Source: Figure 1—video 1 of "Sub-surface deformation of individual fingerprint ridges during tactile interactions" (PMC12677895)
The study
The authors use optical coherence tomography (OCT) to image living human fingertip skin in cross-section and track individual fingerprint ridges during contact with transparent plates.

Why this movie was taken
It shows example recordings and the tracking. A healthy adult's left middle finger is held fixed while a plate is pressed on it lightly and slid back and forth (distal and proximal) at 0.8 mm/s, 7.6 mm each way. Title cards separate the sequences: flat plate ("Stick to slip"), then, per the caption, a plate with a groove (0.3 mm deep) and one with a raised edge (0.4 mm high), both 1 mm wide. Each sequence is shown raw, then processed with one tracked ridge overlaid: blue mesh, stratum corneum; orange mesh, upper viable epidermis. Greyscale is the OCT signal, with no stain. Slices are 4 mm wide, taken through the plate along the finger's distal-proximal axis at 10 frames per second. Playback speed and the meaning of the corner number are not stated; the ruler is unlabelled.

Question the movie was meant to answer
How do single ridges and the layers beneath the surface move and change shape, if at all, as each plate slides over them?

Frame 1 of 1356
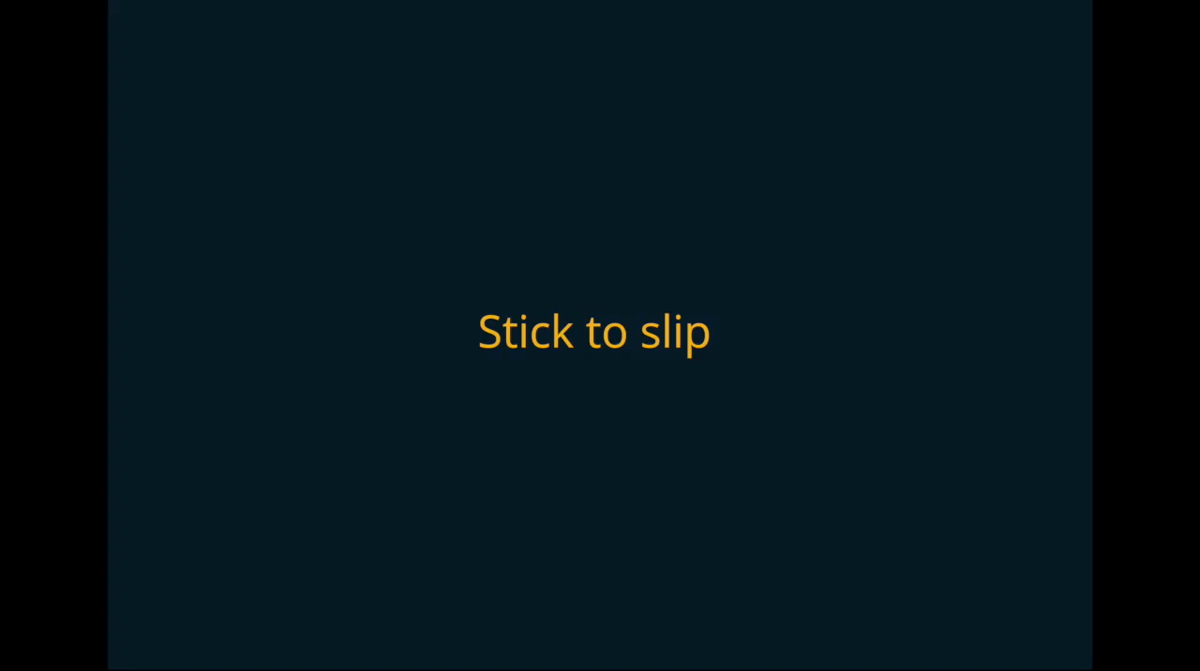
Fingertip skin is a layered tissue that carries contact forces from its surface to touch receptors. Each fingerprint ridge is capped by stratum corneum, a thick sheet of dead, keratin-packed cells. Beneath it lies the softer viable epidermis, where living keratinocytes divide and move outward, and its downward folds interlock with the dermal papillae. Sweat ducts run through the epidermis and open along the ridge crests. From other work, Merkel cell endings sit at the base of the epidermal folds and Meissner corpuscles in the papillae, while Ruffini-type endings and Pacinian corpuscles have been described deeper, so how a ridge deforms helps determine which afferents fire.

When a plate starts to slide, friction first holds the skin to it and the tissue shears; once the tangential load exceeds what friction can hold, the contact slips, often from its margin inward. The experiment asks whether a single ridge then tilts, shears, flattens or stretches, and whether the stratum corneum and upper viable epidermis deform alike.

No skin is visible yet: this frame holds only the "Stick to slip" title, announcing the flat-plate sequence, so the finger's resting shape and loading state cannot be judged.

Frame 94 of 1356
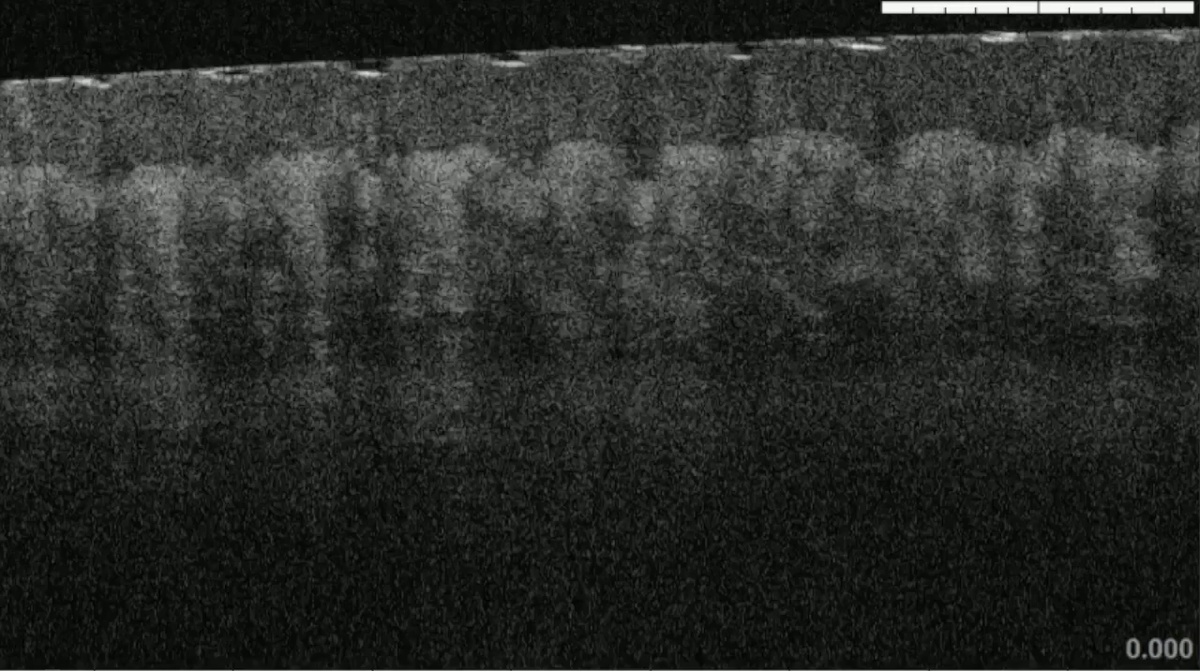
The fingertip is already loaded against the plate. Its ridge crests are pressed into an almost straight contact line, while the furrows between them probably persist as thin gaps, marked by short, bright reflections where trapped air would meet skin and plate. If the view spans the full 4 mm slice, these sit roughly 0.4-0.5 mm apart, a plausible fingerprint ridge spacing.

The stratum corneum forms the even grey sheet below. Under it the viable epidermis scatters more strongly, probably because of its living, nucleated cells, and its upper border domes upward between successive furrows, so each surface ridge has a matching relief underneath. The contact flattens the crests without erasing that deeper relief, but no unloaded view is available to show how the layers share the flattening.

The dark columns below some furrows may be partly optical shadows. This single view gives a reference shape and cannot show sticking, slipping or shear.

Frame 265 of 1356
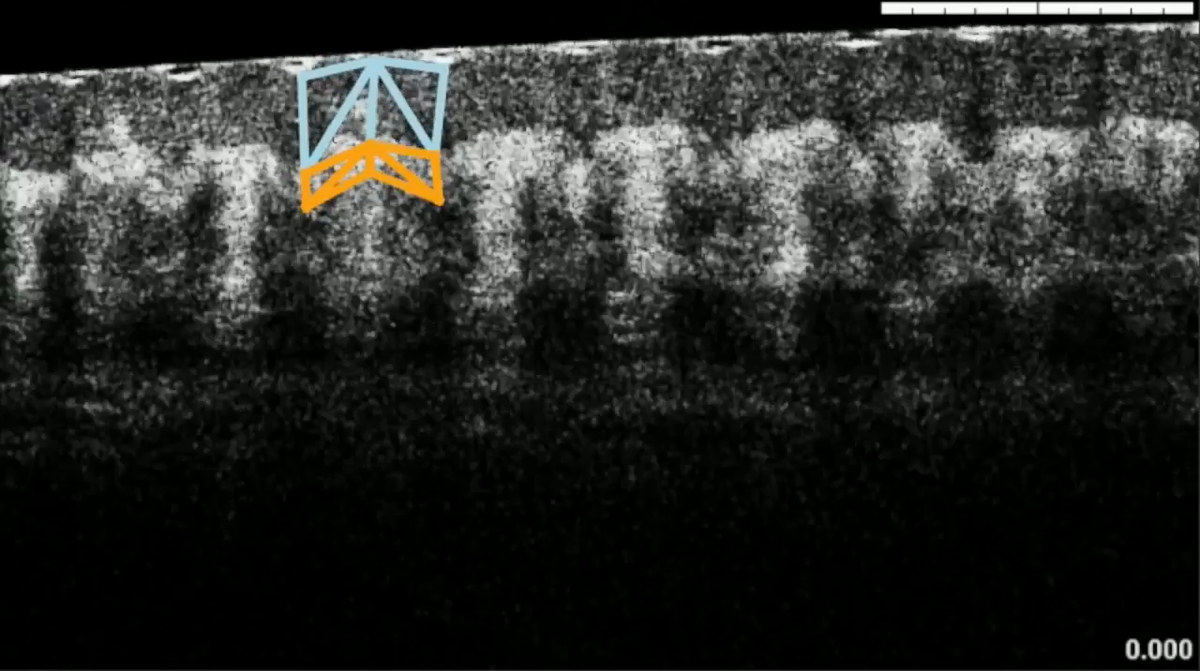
The plate drags the fingertip skin along by friction until the stretched tissue stops following it, and the tissue shears beneath the contact. The ridges first travel together at a steady pace for about 2.4 mm (4 mm slice assumed), as expected of skin stuck to a steadily moving plate. They then slow, stall after about 2.75 mm and drift back by about 0.25 mm. A stall this far short of the 7.6 mm stroke, followed by a creep much slower than the outward travel, fits slip under a plate that keeps moving, although no mark on the plate shows its motion directly.

During the carry, landmarks deep in the tissue fall behind the upper layers by about 0.1 mm, and the once upright columns in the living layers come to slant, their tops leading in the direction of travel. The stratum corneum keeps a similar thickness and stays against the plate, suggesting that it is carried as a coherent sheet over softer, shearing layers.

The columns now stand upright again, but this is not recovery: the processed version has begun and replays the same recording from an earlier moment, while the skin is still being carried. Its meshes outline one nearly symmetrical ridge, a reference for later tilt or shear.

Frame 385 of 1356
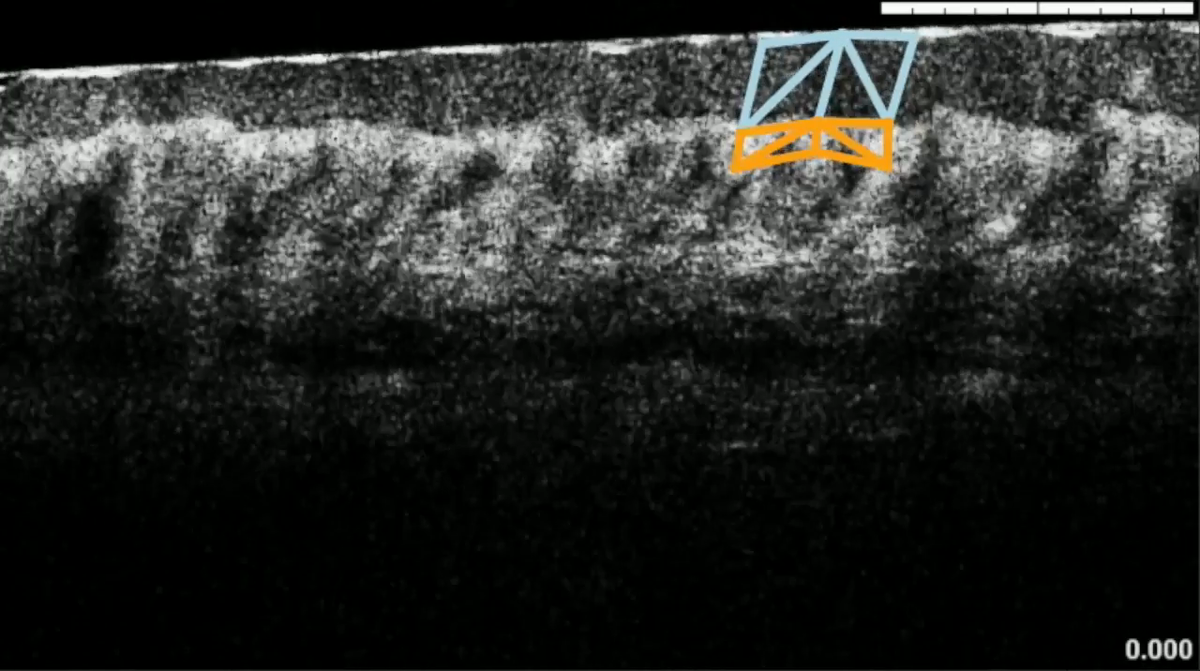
The tracked ridge passes from being carried with the plate to, most likely, being slid under by it. It travels about 1.7 mm, if the view spans 4 mm, at a steady pace until a rather abrupt stall near frame 320. It then drifts back by about 0.25 mm. The finger is held, so stretching deep tissue probably pulls back until friction can carry the ridge no further. At the ridge's initial pace a 7.6 mm stroke would still be under way, so slip explains the stall better than a plate reversal, which should carry a stuck ridge back just as fast as it came.

The ridge also changes shape, mostly once it stalls. While it is carried, its stratum corneum mesh leans by only about 5° or less. As travel ends the mesh widens by roughly 15%, then narrows most of the way back. It finishes as a leaning parallelogram, outer face ahead in the direction of earlier travel, with its thickness little changed. The viable epidermis below loses much of its dome, and deeper columns slant the same way. Shear therefore reaches the stratum corneum too, so my picture of a coherent sheet carried over softer layers was too simple. Out-of-plane motion may contribute to the apparent flattening.

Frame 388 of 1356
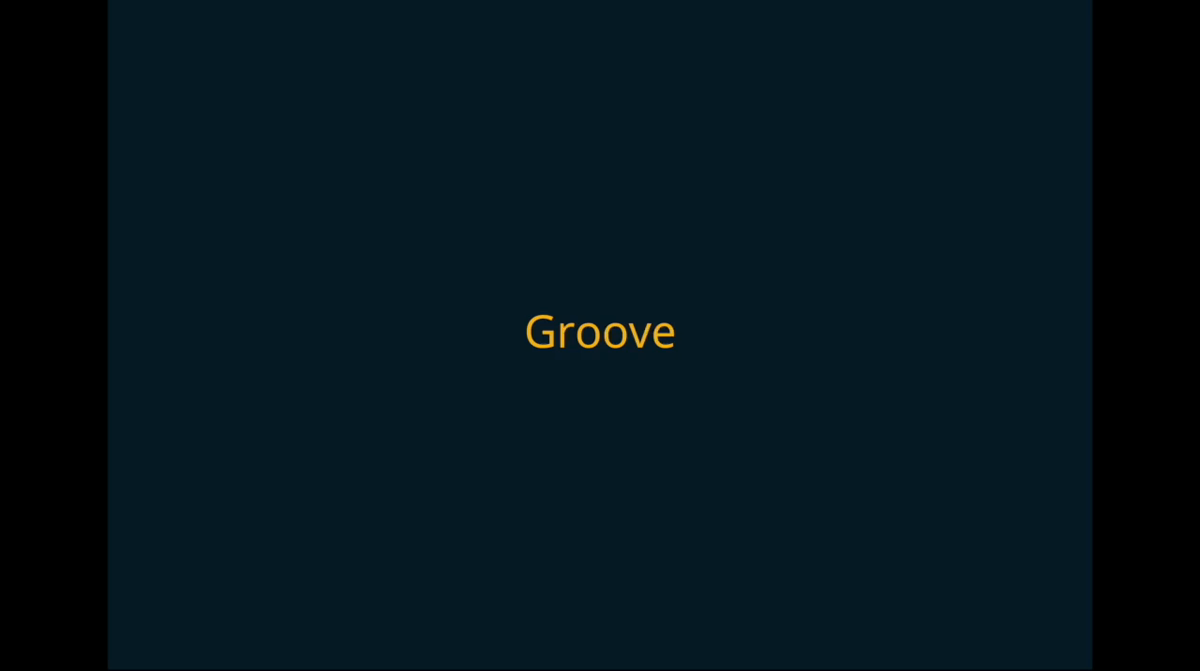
The skin's response to the flat plate ends here without a visible recovery. In its last view the tracked ridge is still sheared: the stratum corneum mesh leans by roughly 15°, while the thin viable epidermis mesh beneath stays nearly upright along its midline. Friction was therefore probably still loading the ridge, and whether it springs back elastically on unloading or reversal is untested.

No skin is visible now, as the title opens the groove sequence. The new plate changes the mechanical problem. A flat surface supports every crest, but a 1 mm groove could span about two ridges at the spacing estimated earlier, leaving them briefly unsupported. They might bulge into the gap, regain their relief, or tilt at its edges, or a stiff stratum corneum might bridge it. From other work, slowly adapting type 1 afferents, which end on Merkel cells, respond strongly to edges, so such local strain could be what signals the groove.

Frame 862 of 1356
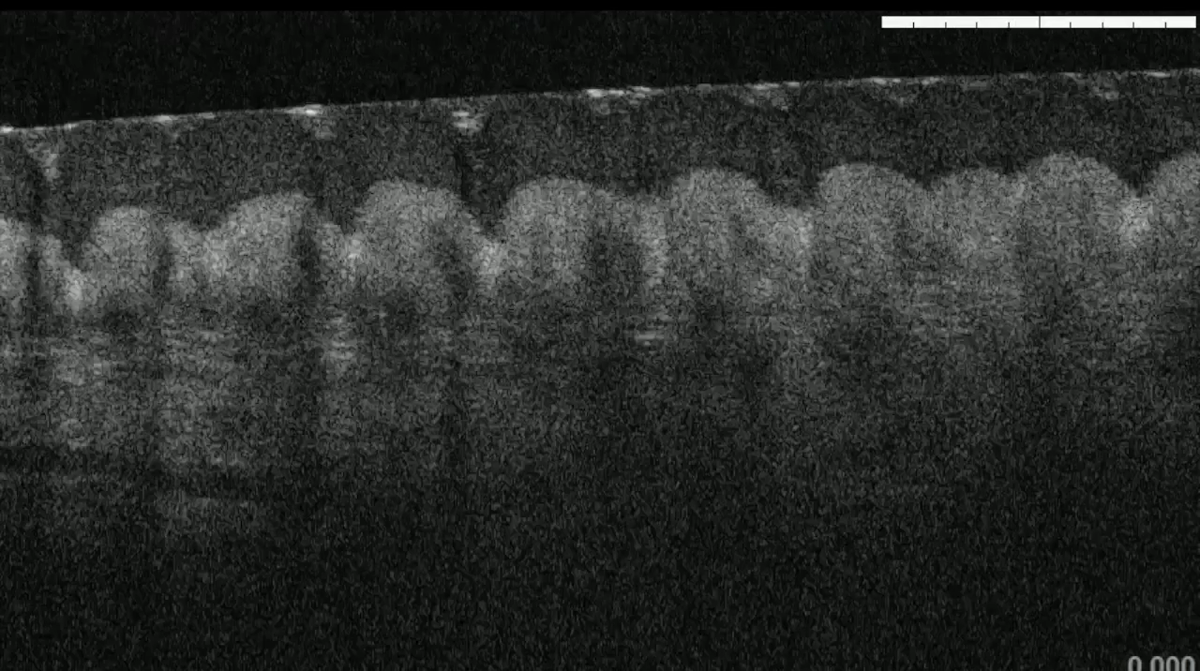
The fingertip skin spans the passing groove without filling it, while each ridge tilts one way and then the other as the groove's two rims cross it. The skin is first carried about 1.2 mm with the plate (4 mm slice assumed), then largely stops while the groove, about 0.9 mm wide, moves on past it. Beneath the groove the skin rises only about 0.1 mm, leaving a clear air gap below the ceiling. That gap shortens the light path, so if the plate's refractive index is near 1.5 most of the rise could be optical. A stiff stratum corneum probably bridges the opening.

In the tracked ridge, the leading rim broadens and flattens the crest. Its outer face then slopes about 13°, near side raised, narrows by roughly a tenth inside the groove, and slopes about 14° the opposite way at the trailing rim. The epidermal dome flattens at the rims and rounds up between them. Width, slope and dome then return close to their starting values, so the response is local and largely elastic, though the curved groove may distort widths. All the skin in view also shifts back by about 0.15 mm and forward again during the passage, probably friction partly releasing and catching.

The Edge title has now passed, and the new sequence opens with a flat part of the plate against continuous skin. The viable epidermis keeps domes roughly 0.5 mm apart. Several furrows open obliquely, their mouths about 0.1 mm to one side of the deeper notches, which could be natural obliquity or shear left by loading or an earlier stroke.

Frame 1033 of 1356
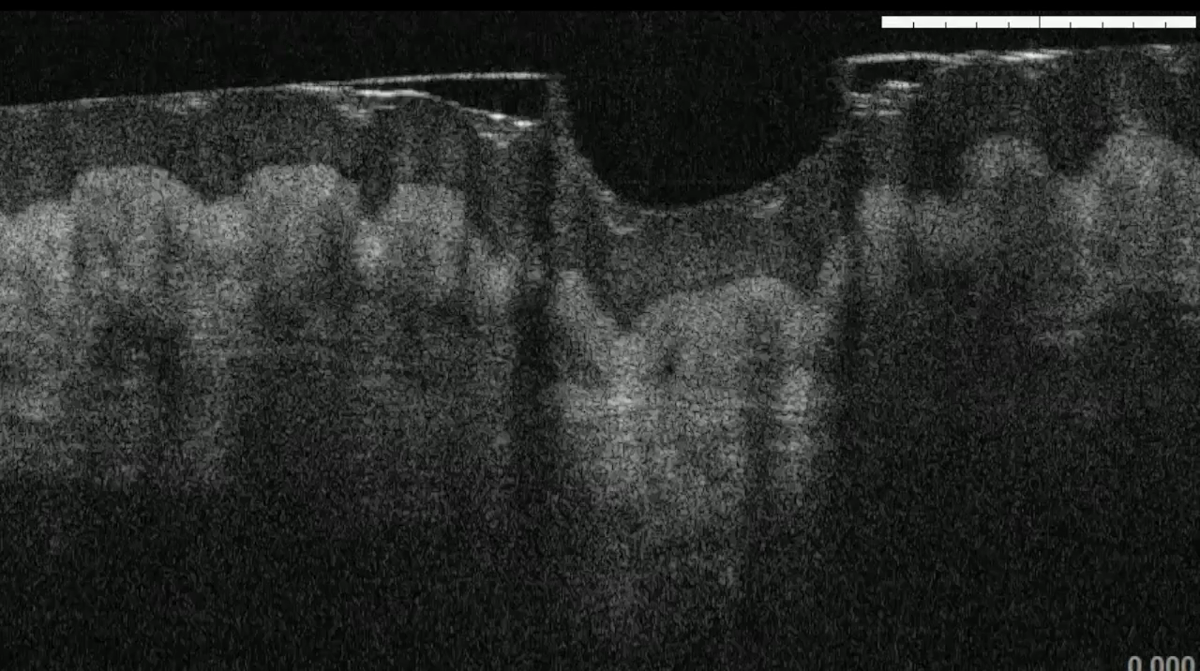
The fingertip skin first rides with the plate, then slips while a raised edge travels across it. After a short rest, ridges and deeper landmarks shift together by about 0.9 mm (4 mm slice assumed), then nearly stop, all before the edge comes into view. The oblique furrows and duct keep the slant they had at rest, so this drag adds little visible shear. The edge then advances about 1 mm in the time that skin ahead drifts only 0.2 mm, so it supplies the plate reference missing on the flat plate and shows real sliding.

Under the edge, the stratum corneum bends into a cup about 1 mm wide but keeps roughly its usual thickness, so the softer layers beneath probably yield most. The viable epidermis is pushed inward with it and its domes broaden. On both sides skin lifts off the plate, leaving air wedges, probably because the stratum corneum resists sharp bending. Refraction may exaggerate the abrupt steps at the flanks.

Behind the edge, skin regains plate contact and domes reappear, suggesting rapid, largely elastic recovery. Bending concentrated at the flanks could be what edge-sensitive afferents signal.

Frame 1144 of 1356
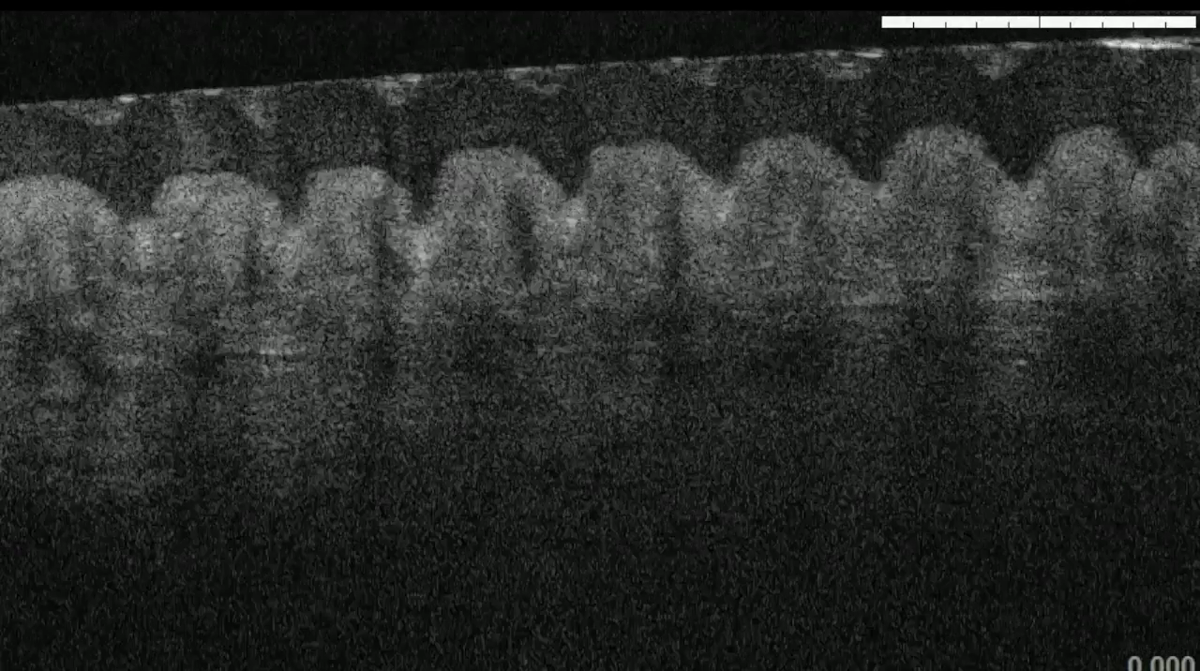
The skin recovers quickly once the raised edge has passed, and friction then begins to drag it back the other way. The edge advances about 2 mm before leaving the slice (4 mm width assumed), while the ridges behind it drift only about 0.3 mm, so they are sliding under the plate. They then slide back by about 0.15 mm and briefly catch again, as stretched tissue would under intermittent friction. The cup travels with the edge rather than with particular ridges, and the air wedge closes behind it. Broadened, flattened domes give way to rounded ones about 0.5 mm apart, capped by a continuous stratum corneum. This strengthens the case for largely elastic recovery, though small viscoelastic lags could be missed.

Late in the interval, the row of domes moves as a block by about 0.35 mm, opposite to the edge's earlier travel and almost as fast as the edge had moved. Each step is far shorter than a ridge spacing, so this is real motion rather than confusion between neighbouring ridges. The plate has probably reversed and the skin is sticking to it again. Furrow mouths still sit about 0.1 mm to the same side of the deeper notches as before the stroke, which favours natural obliquity over fresh shear.

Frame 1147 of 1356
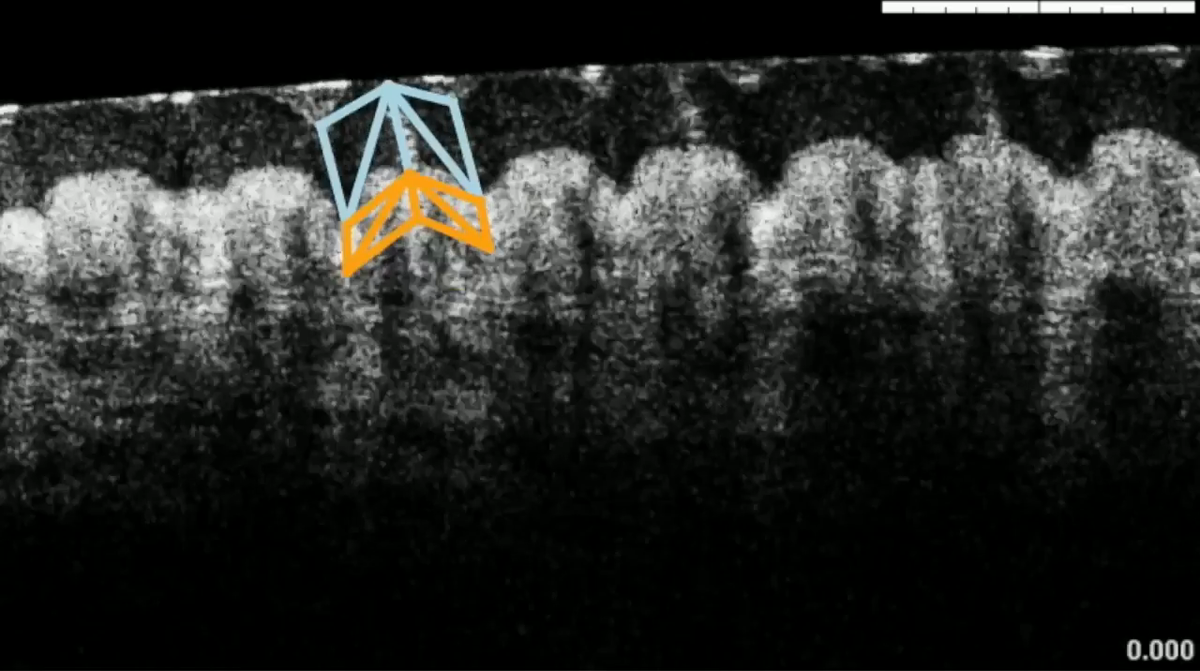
The tracked ridge starts this processed sequence already leaning, so its reference shape is probably not a relaxed one. The abrupt change since the last view is a switch from raw to processed recording, not a tissue response: it returns to the moment when the skin had just been carried about 0.9 mm by the plate and had begun to slip (4 mm slice assumed). The furrow mouths at the top of the stratum corneum mesh sit about 0.08 mm to one side of their bases, a tilt of roughly 15°. Outer and inner widths are nearly equal, as expected from shear rather than stretch. The viable epidermis below tilts less, about 5-7° along its midline, and keeps its dome.

A thin bright line, probably the sweat duct, runs near the mesh midline with a similar slight slant. The lean points against the drag that has just occurred, and furrows were already oblique this way before it began. Natural ridge asymmetry or an earlier opposite stroke therefore explains it better than the current drag. The surface is continuous with no dent, so the raised edge is not yet acting here. Later tilt must therefore be judged as change from this lean, not from upright.

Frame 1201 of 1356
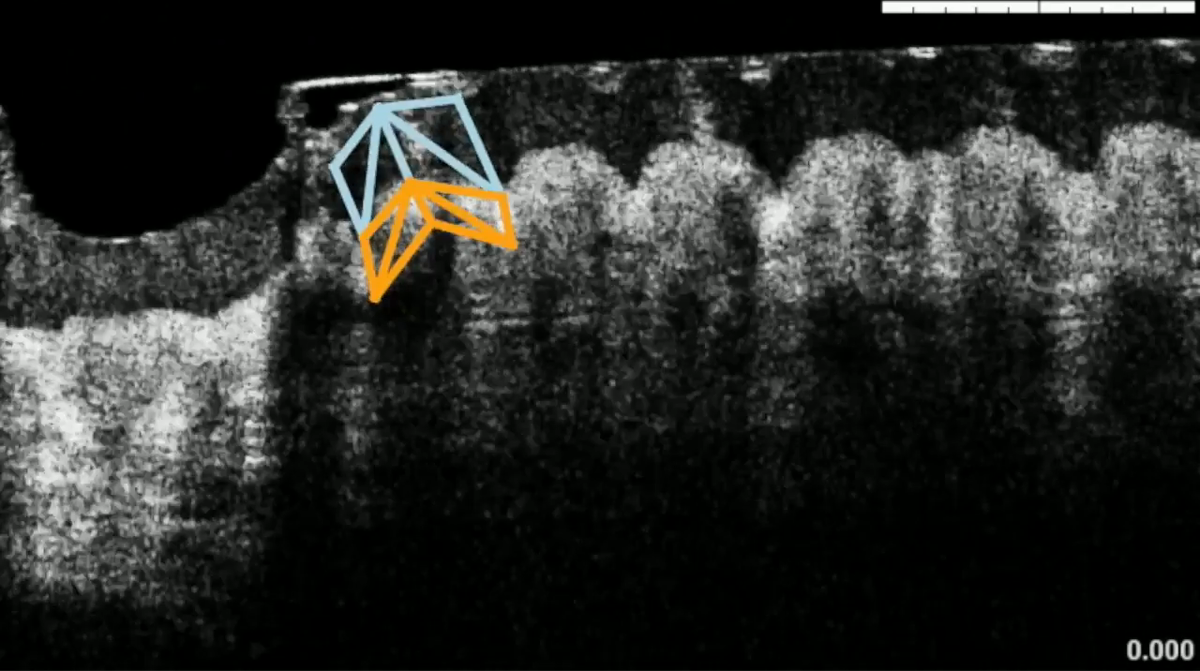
The tracked ridge tips toward the oncoming raised edge as the skin bends into the dent. The edge enters the view and advances about 0.9 mm across it (4 mm slice assumed), but the ridge shifts less than 0.1 mm, ending close to its starting place, so the plate slides over it. Its meshes barely change until the edge is within about a ridge width. Then the furrow on the near side sinks while the far furrow stays near the plate, and the outer face steepens by nearly 20°.

The lean of both stratum corneum and viable epidermis grows by roughly 8°, against the expected frictional drag, so local bending probably dominates. The near flank of the stratum corneum mesh shortens by about a quarter and the epidermal dome becomes lopsided, though refraction at the air wedge may exaggerate both. Ridges farther ahead keep their domes and plate contact, so the deformation is local. The initial lean also opposed this plate travel, making natural obliquity or an earlier stroke likelier than current drag.

